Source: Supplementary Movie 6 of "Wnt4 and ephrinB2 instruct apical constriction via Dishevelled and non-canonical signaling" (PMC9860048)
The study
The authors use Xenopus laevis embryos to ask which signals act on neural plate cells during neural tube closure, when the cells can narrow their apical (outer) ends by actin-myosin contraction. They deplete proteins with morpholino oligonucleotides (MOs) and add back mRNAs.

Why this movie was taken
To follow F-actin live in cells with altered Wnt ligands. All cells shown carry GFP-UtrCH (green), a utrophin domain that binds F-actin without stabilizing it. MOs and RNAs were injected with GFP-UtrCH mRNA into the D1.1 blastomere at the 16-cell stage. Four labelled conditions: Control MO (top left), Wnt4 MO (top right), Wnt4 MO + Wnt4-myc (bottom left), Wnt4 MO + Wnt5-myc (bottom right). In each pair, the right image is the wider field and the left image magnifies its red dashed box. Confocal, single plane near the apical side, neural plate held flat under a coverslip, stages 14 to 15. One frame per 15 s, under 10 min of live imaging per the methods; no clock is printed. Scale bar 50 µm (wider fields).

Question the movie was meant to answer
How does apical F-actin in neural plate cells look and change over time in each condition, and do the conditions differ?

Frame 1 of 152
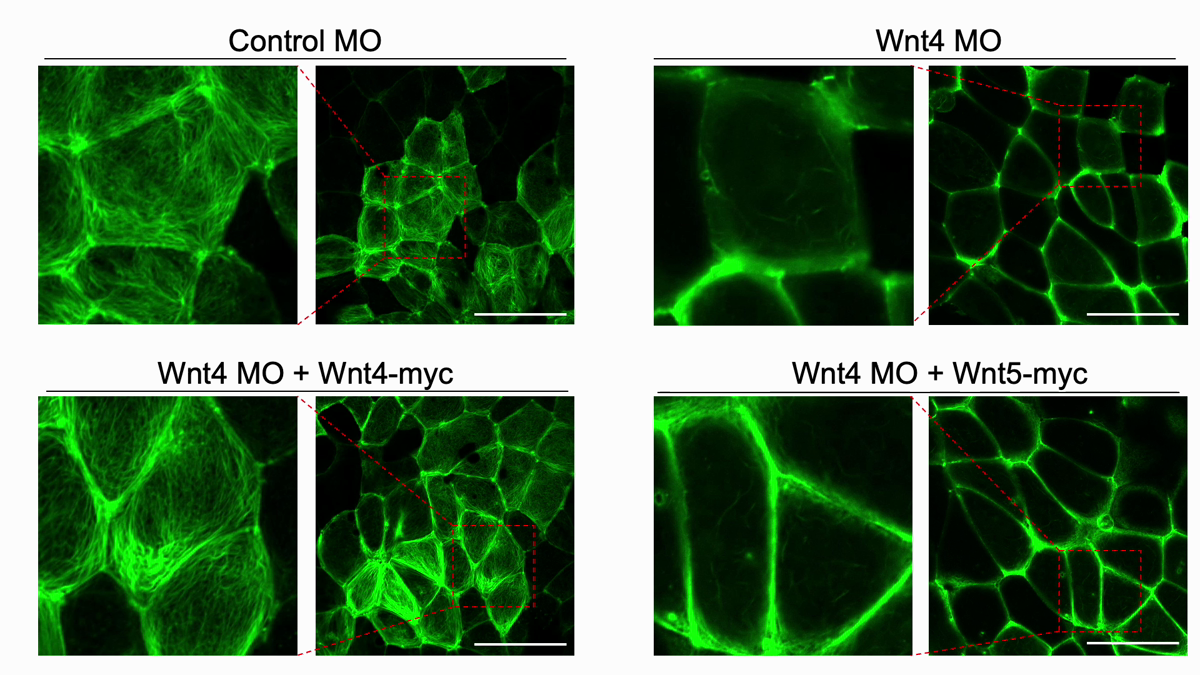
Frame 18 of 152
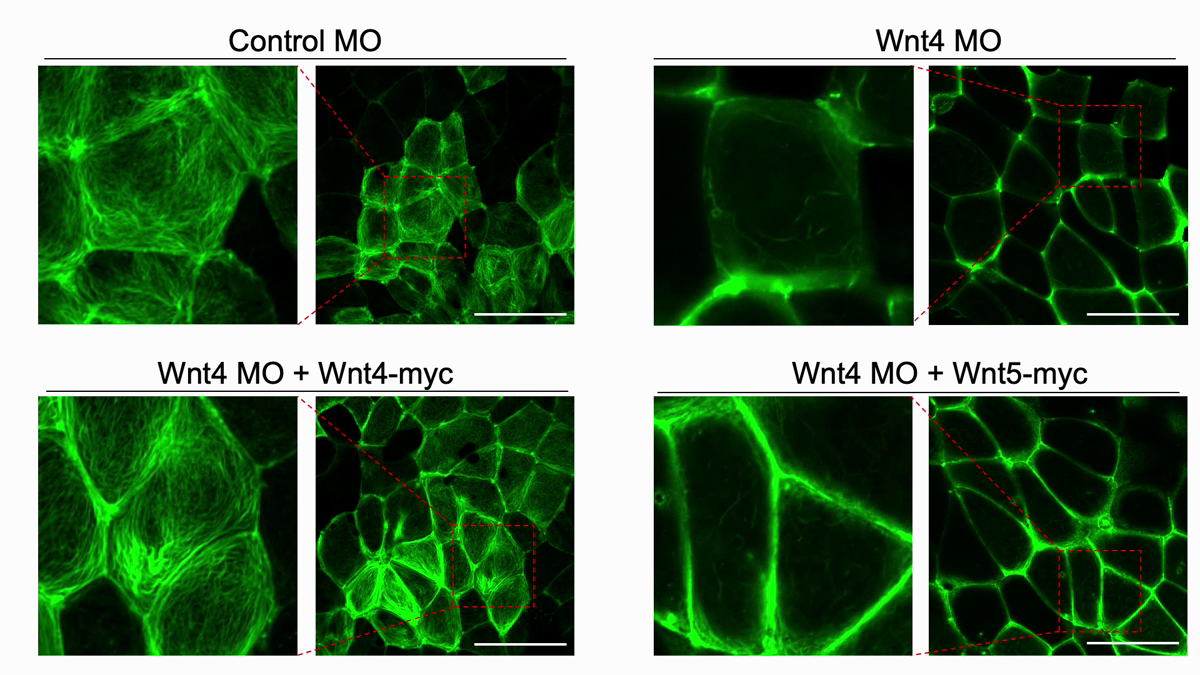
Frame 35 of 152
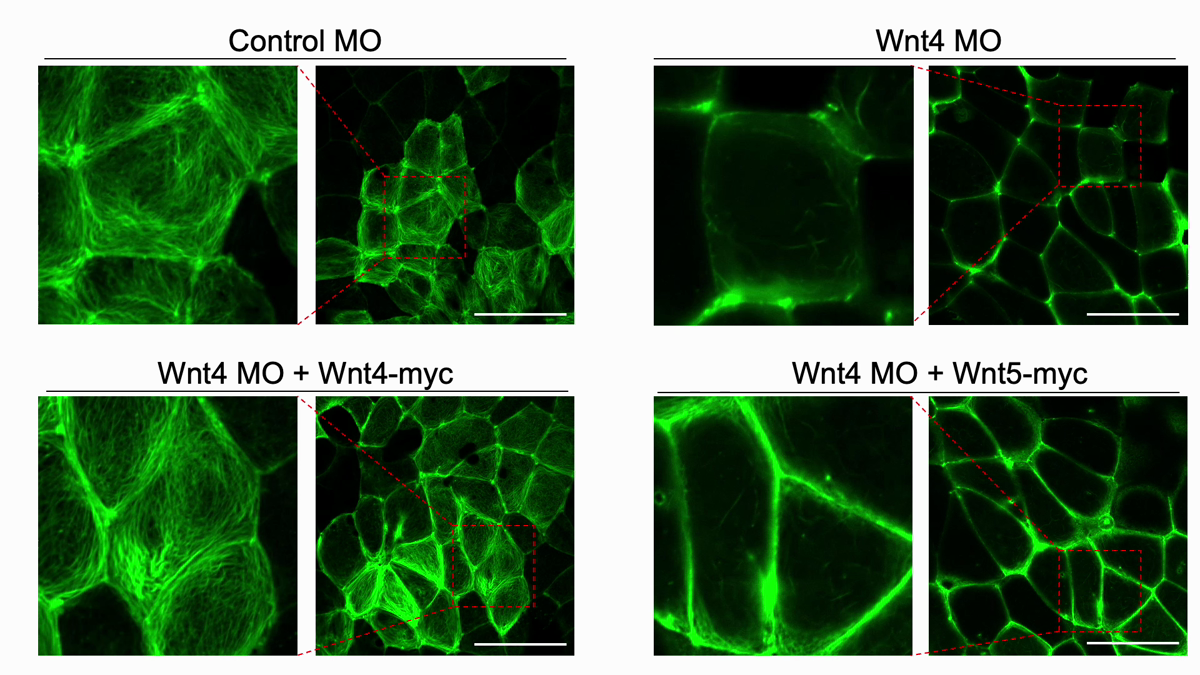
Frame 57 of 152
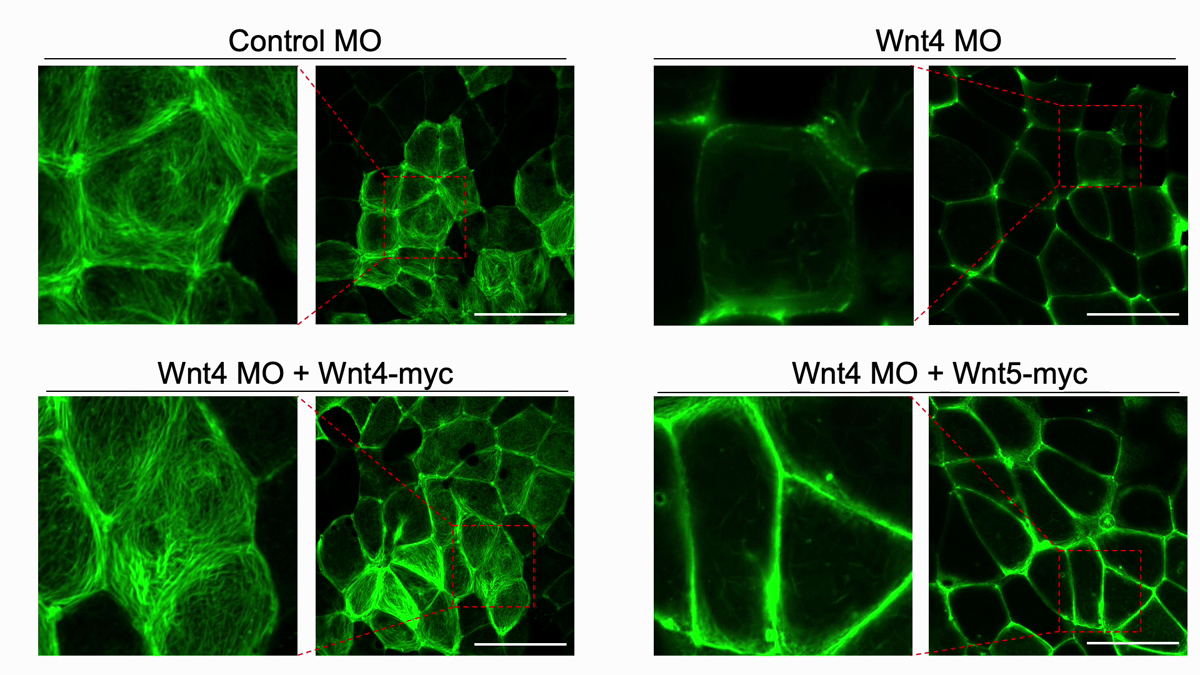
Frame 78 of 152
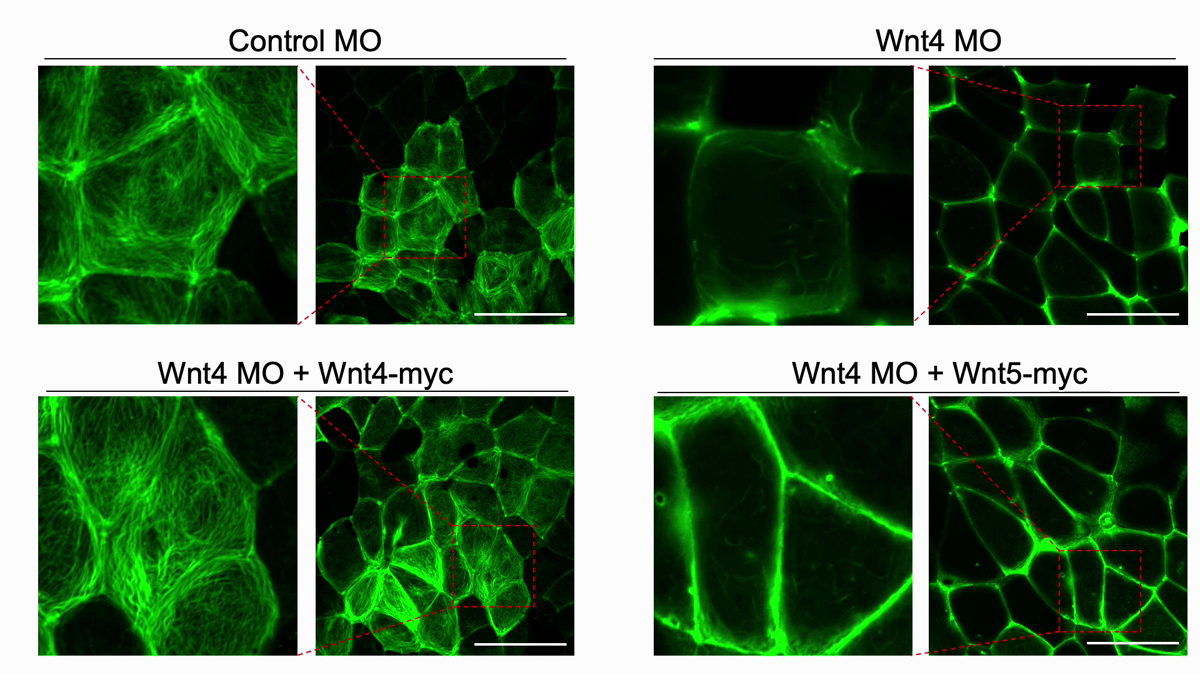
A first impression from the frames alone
Rescued cells share a rosette in which thick medial bundles of several neighbours point at common vertices. Several adjacent wedge-shaped cells carry bundles much thicker than those in most neighbours, and the bundles fan out from shared vertices. The arrangement lasts through all of the non-replayed images. Rescue here does more than restore an even mesh: it shows multicellular alignment not seen in the Wnt4 MO or Wnt5-myc fields, and only weakly in control. It is known that medial actomyosin can transmit force through vertices. Inference: uneven Wnt4 dose or locally high tension may align actin across cells, or the rosette may have existed before and be made visible by rescue.

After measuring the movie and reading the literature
Aligned actin in a rescued-cell rosette, not rescue-specific
In one frog neural plate field rescued with Wnt4, about seven cells meet at a common point and four are bright with aligned actin, but only two of those four point at that point, and a control field of a sister movie also has two neighbouring cells fanning to one corner.

The tests that would settle cause, namely myosin and myc staining, laser cuts, z-stacks and counts over embryos, cannot be run on this movie. What follows is one field.

Seen: about seven cells meet at one point throughout the non-replayed images, roughly 8 minutes. Four are bright wedges, and all four have well-ordered apical actin (0.66-0.86) against a median of 0.28 in five mesh cells, one of which reaches 0.66. The centre drifts with the tissue.

The stronger statement, thick bundles of several neighbours fanning from shared vertices, holds only in part. A synthetic fan scores 0.999. Two of four bright wedges point at the rosette centre (0.60, 0.57); the other two score 0.12 and 0.13 and point to their own outer corners (0.69, 0.80). The split persists at frames 64 and 126, and for the pooled wedges the centre is not the preferred convergence point. Of three dim members, two are not radial and one is moderate at 0.44. Thickness cannot be judged: half-widths overlap with mesh cells, pixels are about half a micrometre and up to 36% are saturated.

Specificity to rescue is not supported. In Movie 4's Control MO two of five cells around a vertex fan to it (0.62, 0.80), and Movie 3's ephrinB2 rescue has single-cell fans at two vertices, two of three cells measured. In the first reader's favour, the rosette is the top hit among 14 fields, Movie 6's own control is weaker (0.29 against 0.42), and no other field shows a full bright rosette. Lack of fans in morphant and Wnt5 fields is expected from the loss of medial actin the paper reports; their interiors were not hand-measured.

My preferred reading, fibres laid along each cell and ending at its corners, is also only partly tested. Long-axis alignment clearly beats alignment to the centre in two of four bright wedges. In the other two the centre fits as well or better, and control and mesh cells were not given this test. Tension at the vertex therefore remains a serious rival. Mosaic dose may explain brightness but not alignment.

The paper reports Shroom3 and F-actin near tricellular junctions and unpolarized bundling. The rosette was not found in the text searched or in Figs 2, 3, 5 and 6; Figs 1, 4 and the supplementary figure pages were not viewed. The nearest known work is on stretched neighbours of constricting cells in the Xenopus neural plate, with multicellular vertices under medial force known in Drosophila. What is left as new is a single example of fibre order, so interest is low.

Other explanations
1) Local tension, or a constricting or ingressing centre cell, pulls neighbours and aligns actin. For: dark small centre, high order in 4 of 4 bright wedges, B and D aim at the centre, stretched neighbours of constricting cells known in Xenopus (PMC10733383). Against: A and C aim elsewhere; the centre only drifts over about 8 min. Needs myosin and ablation: cannot be run. About 30%.
2) Mosaic dose: bright wedges inherited more Wnt4-myc and/or GFP-UtrCH. For: means A 153, B 105, C 209, D 159 against E 32, F 23, G 29; RNAs co-injected. Against: probe dose alone would not align fibres. Needs a myc stain or independent lineage marker: cannot be run. Likely contributes to brightness; about 12% as main cause.
3) Coverslip flattening or a focal dip at the vertex. For: pressed embryo, single plane, dark centre. Against: fibres in the wedges look sharp. Needs a z-stack: cannot be run. About 5%.
4) Wnt4 rescue specifically adds multicellular alignment beyond normal. For: top scan score. Against: 2 of 4 bright wedges only, one field, and a two-cell fan in a control. Needs counts over embryos and dose: cannot be run. About 3%.

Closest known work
Nearest: PMC10733383 (opened by keyword), Xenopus neural plate where constricting cells alternate with elongated neighbours, explained mechanically. Same: tissue, stage, stretched neighbours. Left as new: medial fibre order and direction inside wedge cells around a vertex, in one Wnt4-rescue field.
PMC4775222 (opened): Drosophila multicellular vertices acted on by medial actomyosin of surrounding cells, with ablation; different tissue.
PMC6424563 (opened): Xenopus medial-apical actomyosin transmits tension between cells, vinculin strong at tricellular contacts; animal cap, anillin.
PMC9010020 (opened): heterogeneous medial actin in the Xenopus neural plate; intensity, not orientation.
PMC12448316 (opened): Mrtfa, F-actin and tricellular junctions; no fibre fan in the passages read.

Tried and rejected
Convergence on one shared vertex: fails for 2 of 4 bright wedges and for the pooled group. Thicker bundles: not shown. Progressive constriction or resolution: centre only drifts; its area was not measured. Field-wide aster scan: finds the rosette first but also scores ordinary junction vertices, including morphant and mutant fields at 0.33-0.35, so it cannot rank conditions. Polygons were hand-drawn, unblinded, moved rigidly for later frames, with one field per condition.

